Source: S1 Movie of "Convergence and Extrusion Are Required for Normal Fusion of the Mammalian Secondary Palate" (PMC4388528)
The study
The authors use confocal live imaging of palate explants, with inhibitors and mouse genetics, to study how cells behave when the two palatal shelves, the paired outgrowths that form the roof of the mouth, meet during development.

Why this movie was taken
It is part of the basic description of untreated tissue. Recently adhered E14.5 palatal shelves from a K14-Cre; ROSA26 mTmG/+ embryo were cultured oral surface down in medium with low-melting agarose at 37°C. The field is in the anterior palate, where the shelves had not yet made contact when culture began. Membrane GFP (green) marks cells recombined by the epithelial K14-Cre; membrane tdTomato (red) marks unrecombined cells, chiefly mesenchyme. Single panel, one optical plane (Z3, 10 µm deep), one frame every 10 min for about 16 h; the printed clock runs from 0:00:00 to 16:10:01 (h:min:s). Scale bar 20 µm. The frames carry no anterior/posterior labels.

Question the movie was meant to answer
What do the epithelial cells at the facing edges of the two shelves do over time, and does the arrangement of the epithelium change?

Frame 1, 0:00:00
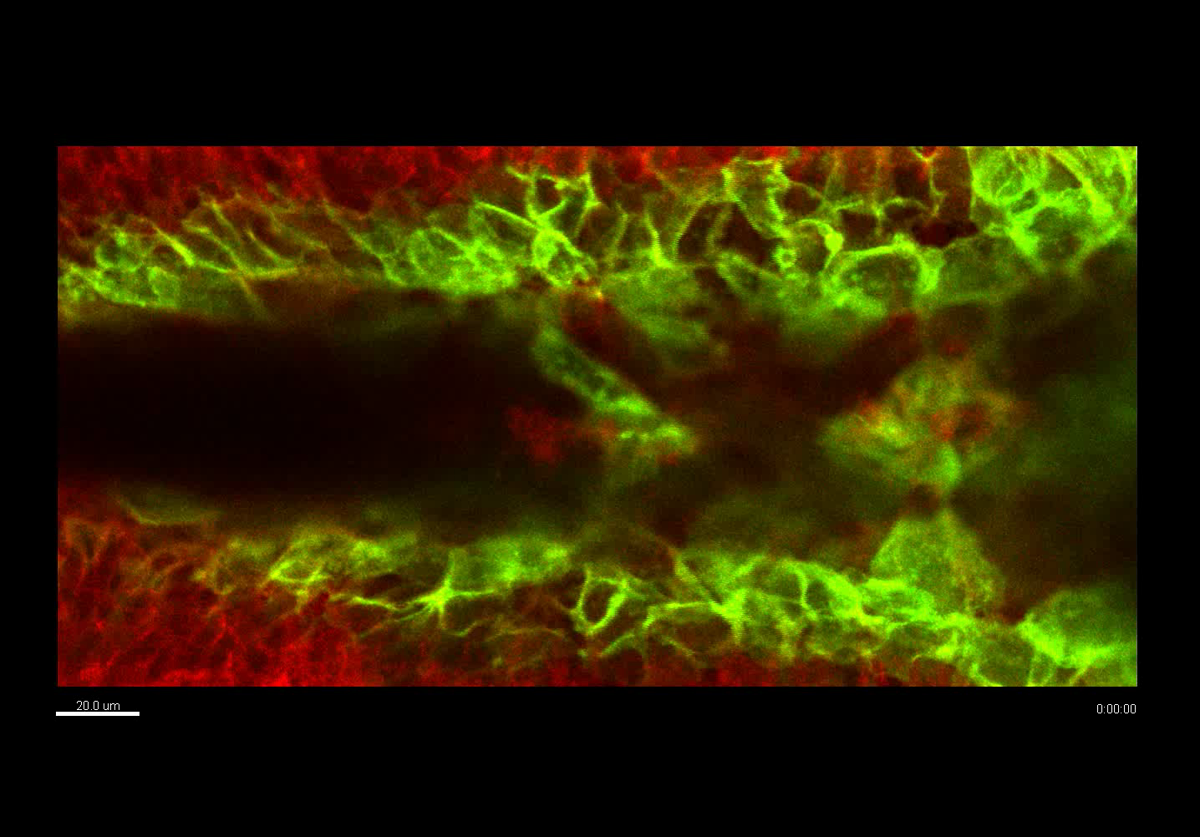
The secondary palate forms when two shelves of mesenchyme, each covered by epithelium, meet at the midline. Other work shows that the epithelium has basal cells beneath a flat periderm, and that the facing layers adhere into a midline seam. The seam must then be removed so that mesenchyme becomes continuous, or a cleft remains. How cells are rearranged and lost during this process has been debated, and following living epithelial cells tests it directly.

Here the shelves are still apart. Membrane GFP outlines an irregular epithelium, one to a few cells deep, along each edge, with tdTomato-marked mesenchyme behind it. An open cleft of roughly 50 µm separates the edges at one end of the field.

Toward the other end, epithelial cells already reach into the space. An elongated GFP-positive cell or small group slants out from one shelf, while a broad-based cell on the opposite shelf tapers to a point at a cluster in mid-gap. That narrow junction suggests adhesion under tension, though one image cannot show force, and one plane cannot show whether the bridge is complete. The cluster carries both labels, so it probably includes recently recombined cells with residual tdTomato, or unrecombined epithelial or periderm cells; its origin is unresolved.

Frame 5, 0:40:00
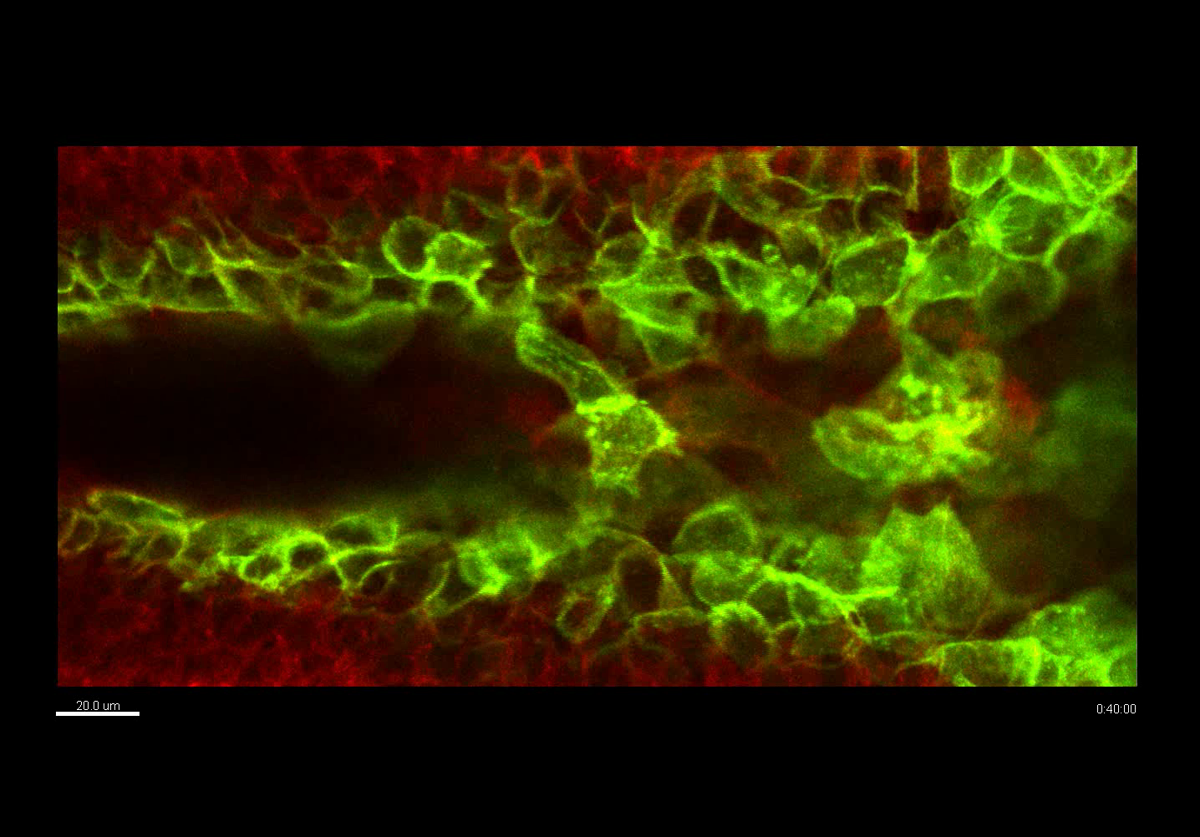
Epithelial cells are spanning the cleft while the shelves themselves have not drawn closer; the open end is about as wide as before. The slanted GFP-positive cell now ends at a bright boundary with a second, ragged-edged cell in mid-gap. Together they form a chain anchored near one shelf, with short points directed toward the other. The second cell sent out a thin process at 0:10, so it is probably probing for contact, although membranes sharpen across the whole field and some of its appearance may be tissue shifting into the optical plane.

The narrow contact described earlier no longer shows in this plane from 0:10. The broad-based cell keeps two points with a concave edge between them, a shape that suggests tension between attachments, perhaps to dim tdTomato-positive cells or above or below this plane. The mid-gap cluster now appears linked to the opposite shelf by GFP-positive membrane. Its bright puncta could be internalised membrane or debris from dying cells; this marker cannot distinguish them.

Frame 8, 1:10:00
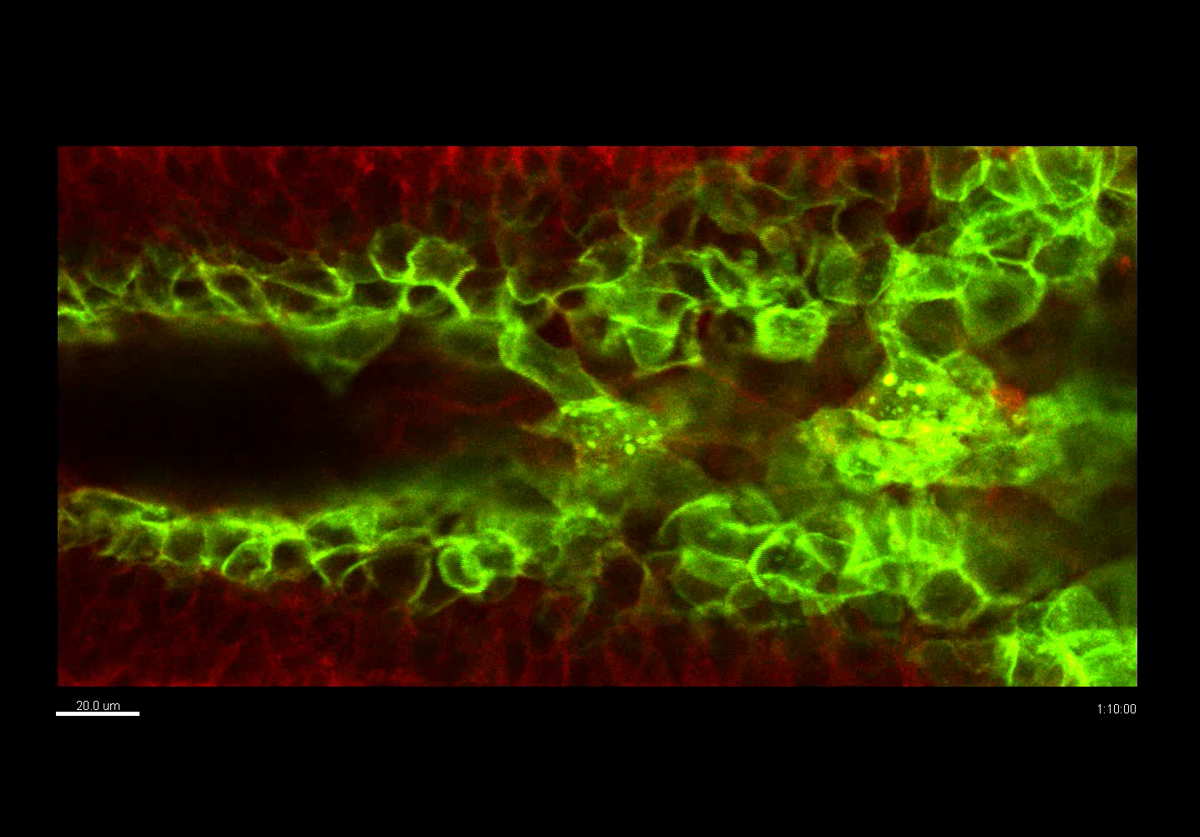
The epithelial bridge is consolidating at the more closed end while a new outgrowth develops along the open cleft. The mid-gap cluster spreads toward GFP-positive cells further into the closed end, and its dark separation from the broad-based cell narrows until fine GFP-positive strands nearly or actually touch it by 1:10. Contact there is therefore probably being rebuilt, although a small shift in depth could also bring existing strands into view. That "broad-based cell" now shows several upright membranes, so it may be a group of cells or one folded surface.

Near the open end, a faint, broad bulge on one shelf edge sharpens into a triangular protrusion reaching about 4 µm further. The epithelial edge beside it also advances about 3 µm, so the protrusion gains little on its neighbours. The mesenchyme behind does not advance, so the epithelium is probably spreading into the cleft ahead of any shelf movement, although part of the edge may be rising into the optical plane.

In the slanted chain, the outer cell loses its crisp outline and pointed ends as its puncta enlarge. Membrane internalisation, cell death or movement out of the plane could each explain this; the slanted cell remains attached.

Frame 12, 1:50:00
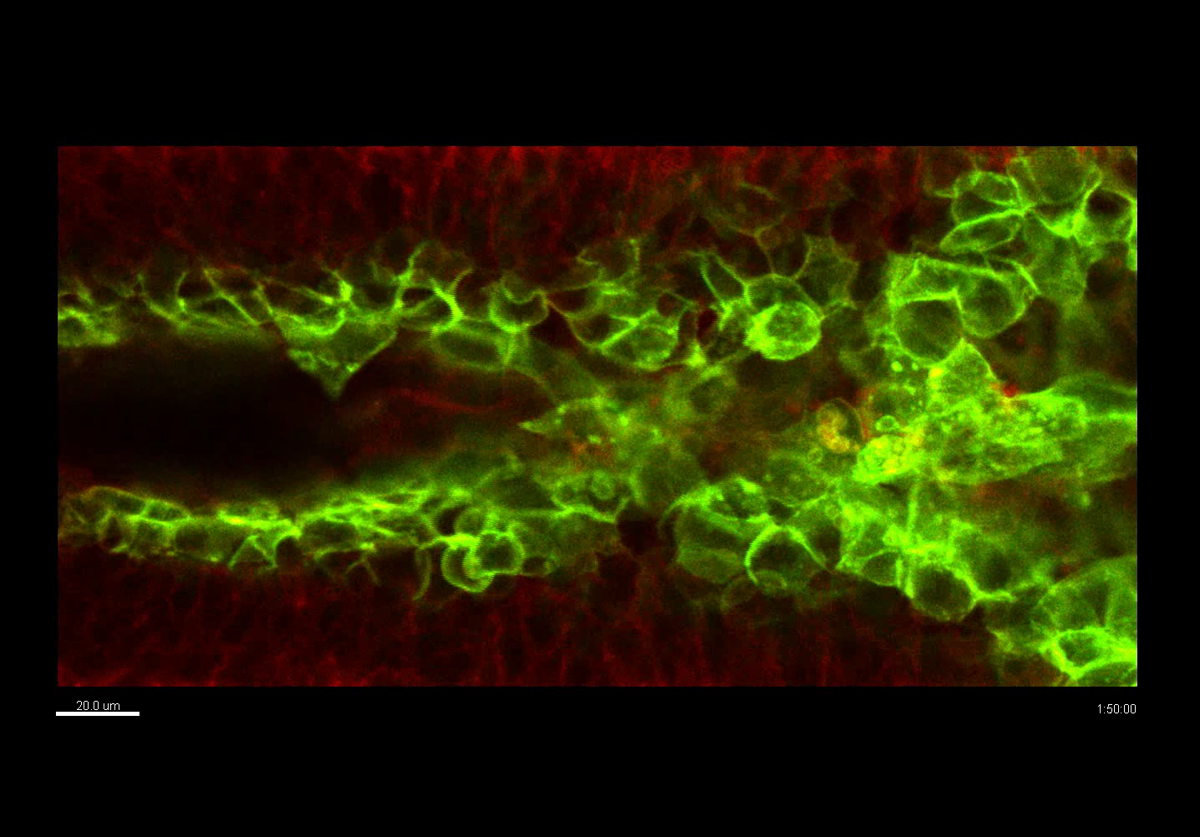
The epithelial bridge is holding and extending into the closed end, while some of its cells probably round up and fragment. Across the former dark separation, a straight GFP-positive membrane now runs from the broad-based group to the mid-gap cluster. It persists from 1:30, which strengthens the case for contact. The cluster's far side resolves into a broad, puncta-rich sheet continuous with GFP-positive tissue beyond, either by spreading or by rising into the optical plane.

On the cluster's open-cleft side, a rounded body carrying both labels separates as a crescent within a thin rim, beside small GFP-positive rings. This could be a dying or engulfed cell, or internalised membrane; there is no death marker.

In the slanted chain, the outer cell's point toward the open cleft is clear again and its puncta fade, so its earlier blurring was not simple loss. The slanted cell itself dims after 1:20, probably leaving the plane or thinning. The triangular protrusion sharpens but barely advances. The cleft has narrowed, from about 47 µm at the start to 35 to 40 µm at its open end, and more near the bridge. The mesenchyme has not moved in to match, so epithelial spreading or a change in depth, rather than approach of the shelves, accounts for it.

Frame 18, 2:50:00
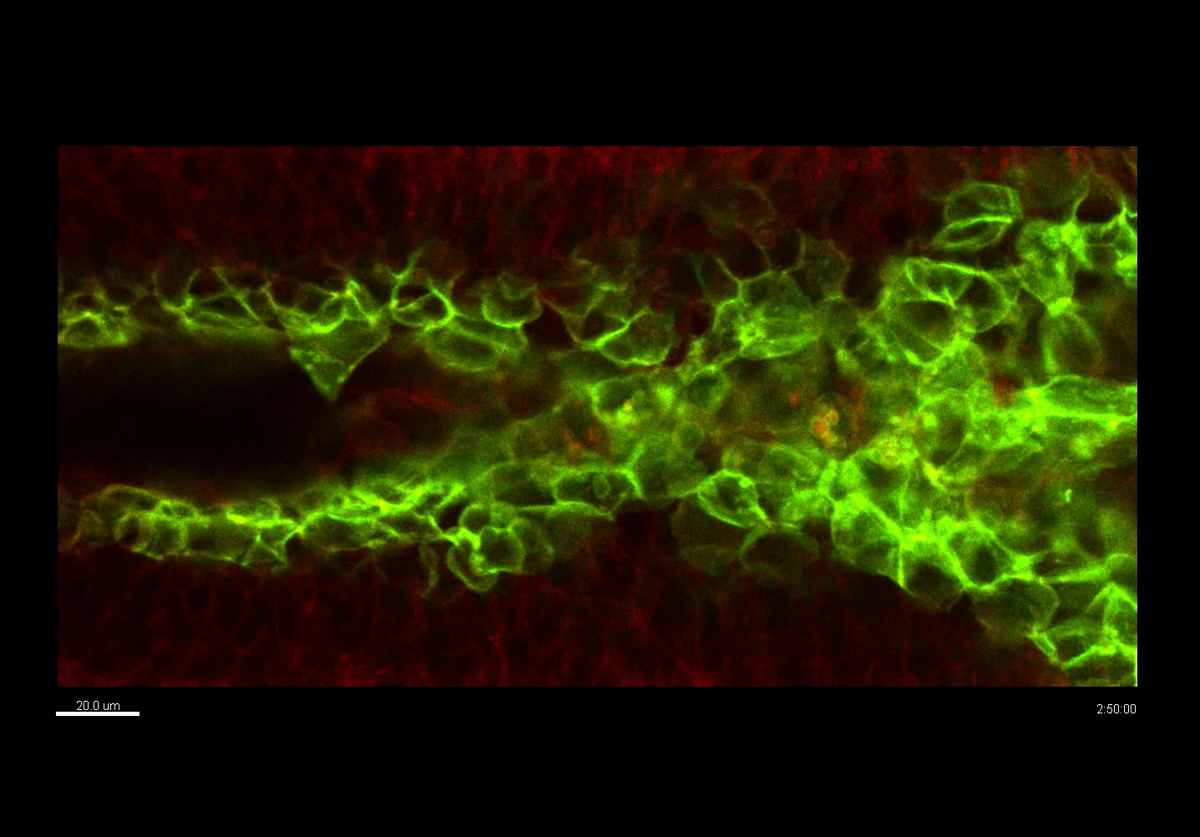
The epithelial bridge is thickening into a multicellular mass that joins the two shelves, while the open cleft holds the narrower width it has reached. At the closed end, the puncta-rich sheet gradually resolves into separate GFP-outlined cells, including one with a clear dark interior by 2:50. Cells are probably packing together and rebuilding junctions here, though a shift in depth could also exchange a cell's surface for its cross-section. The straight membrane to the broad-based group persists all hour as GFP-positive tissue fills in around it, so this contact looks stable.

Nearer the open cleft, the slanted chain's outer cell loses its point after about 2:10. By 2:50 compact, outlined cells occupy that region and appear continuous with both shelves, making a second crossing likely.

The body carrying both labels stays in place and breaks into smaller lumps, which favours a dying or engulfed cell. The triangular protrusion gains puncta but does not advance, so extension there has stalled without a partner in this plane.

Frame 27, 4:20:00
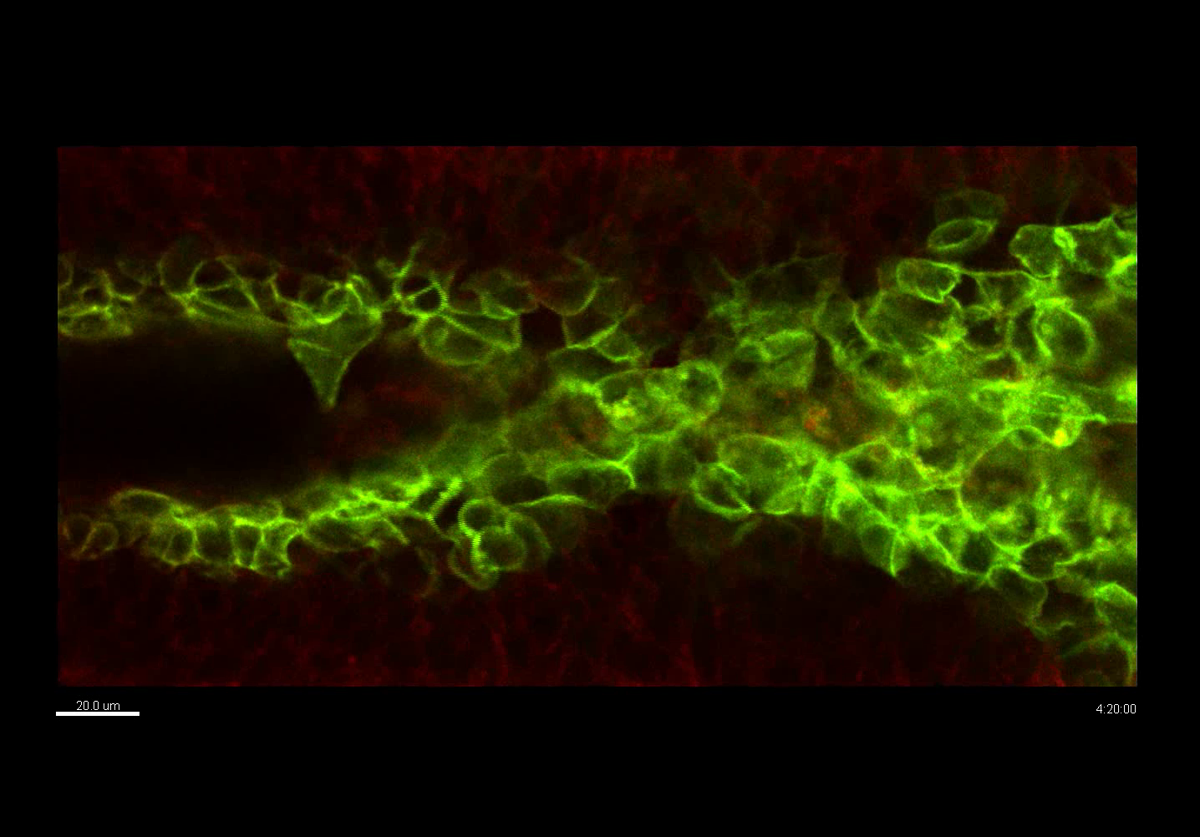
The epithelial bridge is reorganising and already narrowing rather than simply thickening. At the closed end, the epithelium shrinks across the midline from about 75 to 67 µm, the bright elongated band shortens and sags into lobes, and a smooth, curved GFP-positive boundary emerges around 3:20, is clear by 3:40 and then persists. It encloses an area about 30 µm across with a dim interior. This could be a large, flat cell, probably periderm, seen nearly face on, or a pocket lined by epithelial cells; a shift in depth may have helped reveal it.

In the second crossing, cells gather into a compact, sharply outlined group that still adjoins one shelf. Toward the other shelf, epithelial neighbours dim and dark gaps appear, so contact there looks less complete in this plane than at 2:50. Cells may be pulling into the bridge or leaving the plane.

The lumps carrying both labels become smaller and dimmer but remain distinct. They fade no faster than the tdTomato signal of the mesenchyme, so bleaching could explain their loss of brightness and clearance is not yet shown. The triangular protrusion narrows without clearly advancing. The open end widens again, from about 35 to 40 µm, as one shelf's mesenchyme draws back about 2 µm, so tissue there is relaxing apart while the joined end narrows.

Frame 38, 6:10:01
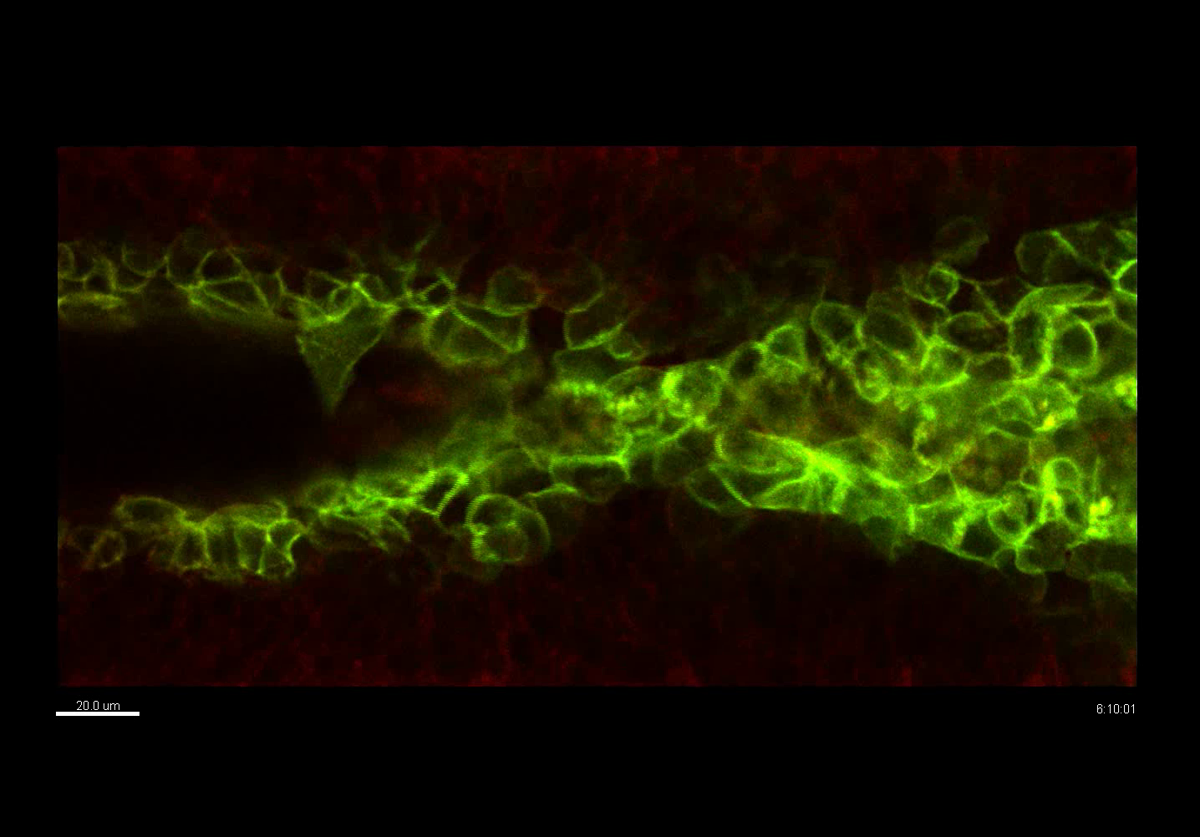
The epithelial mass at the closed end is compacting toward the midline faster than before, its width falling from about 67 to 53 µm in under two hours. Along one shelf, its mesenchymal edge draws in by about 7 µm, and by about 13 µm at the far closed end, and becomes smoother. On the other shelf near the neck, diffuse epithelium gives way to outlined cells 5 to 10 µm closer to the midline. Cells are probably packing inward, perhaps by intercalation. Individual exchanges cannot be followed here, and some cells at the retreating edge dim as if leaving the plane.

The large curved boundary holds until about 5:50, then partly breaks up as small outlined cells occupy its margin. This space is therefore being remodelled, whether it is a flat cell or a pocket. Bright puncta collect nearby, possibly debris or internalised membrane. The lumps carrying both labels are nearly gone by 6:10, fading more than the surrounding tdTomato, which fits clearance or movement out of the plane.

The second crossing stays compact, with only a narrow dark gap along one side. The triangular protrusion keeps its length. The open end widens from about 40 to 48 µm as one shelf draws back about 2 µm, so compaction is confined to tissue already in contact.

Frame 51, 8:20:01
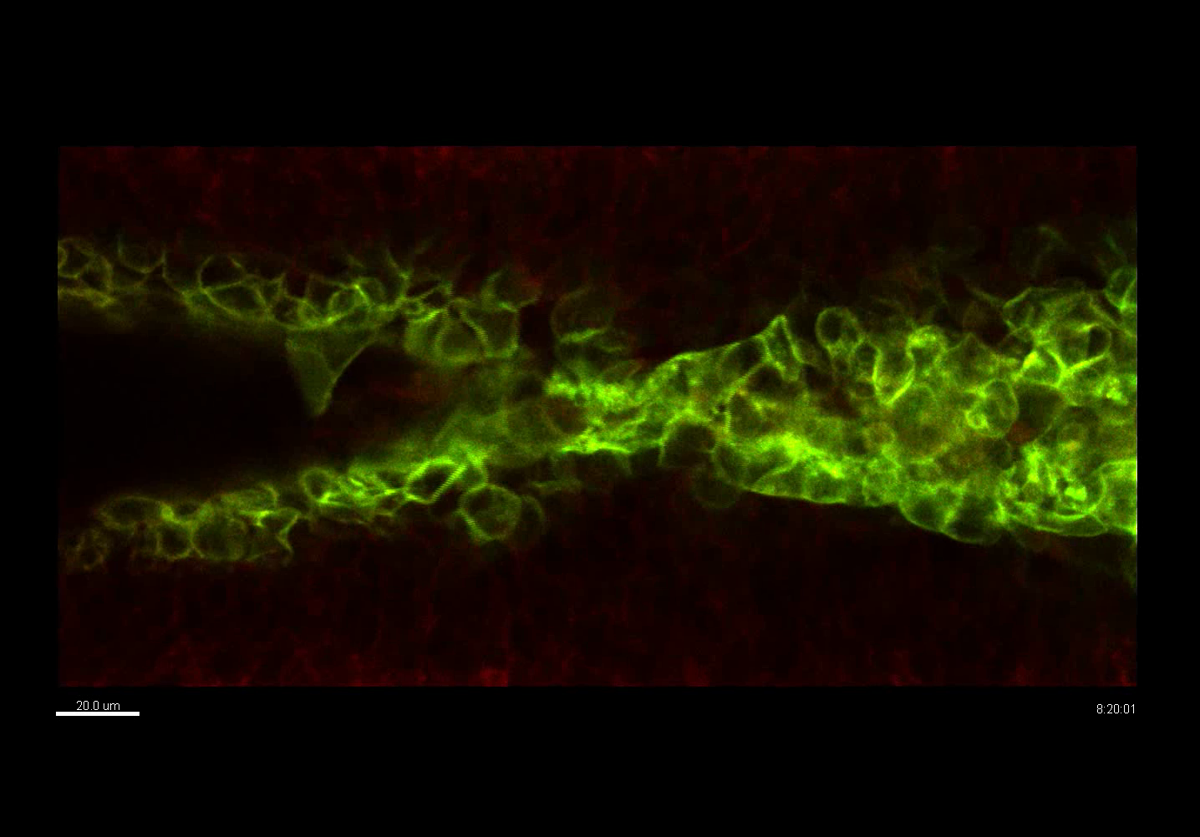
The epithelial mass at the closed end keeps compacting, with its interior being remodelled. One mesenchymal edge moves inward by about 3 to 7 µm and stays smooth, and the mesenchyme beside it follows by about 3 µm, so cells there are probably still packing toward the midline. Much of the narrowing on the other edge comes from outer cells dimming, so migration, loss or exit from this plane could account for it.

Inside the mass, a round body rich in tdTomato emerges around 6:50 and persists beside a widening dark space. It could be an unrecombined cell, perhaps periderm, or a dying cell. A neighbouring GFP-outlined cell rounds up, and from about 7:40 carries a small bright ring, consistent with engulfed material or internalised membrane. Contacts around these cells are probably loosening as others pack together.

At the neck, cells remain crowded into a narrow, puncta-rich crossing, with the dark gap still beside it. The triangular protrusion barely changes and the outer cleft stays 45 µm or more wide. Closer to the neck, though, the cleft narrows by about 4 to 6 µm as one shelf's epithelium shifts inward, so closure is beginning to extend from the joined tissue.

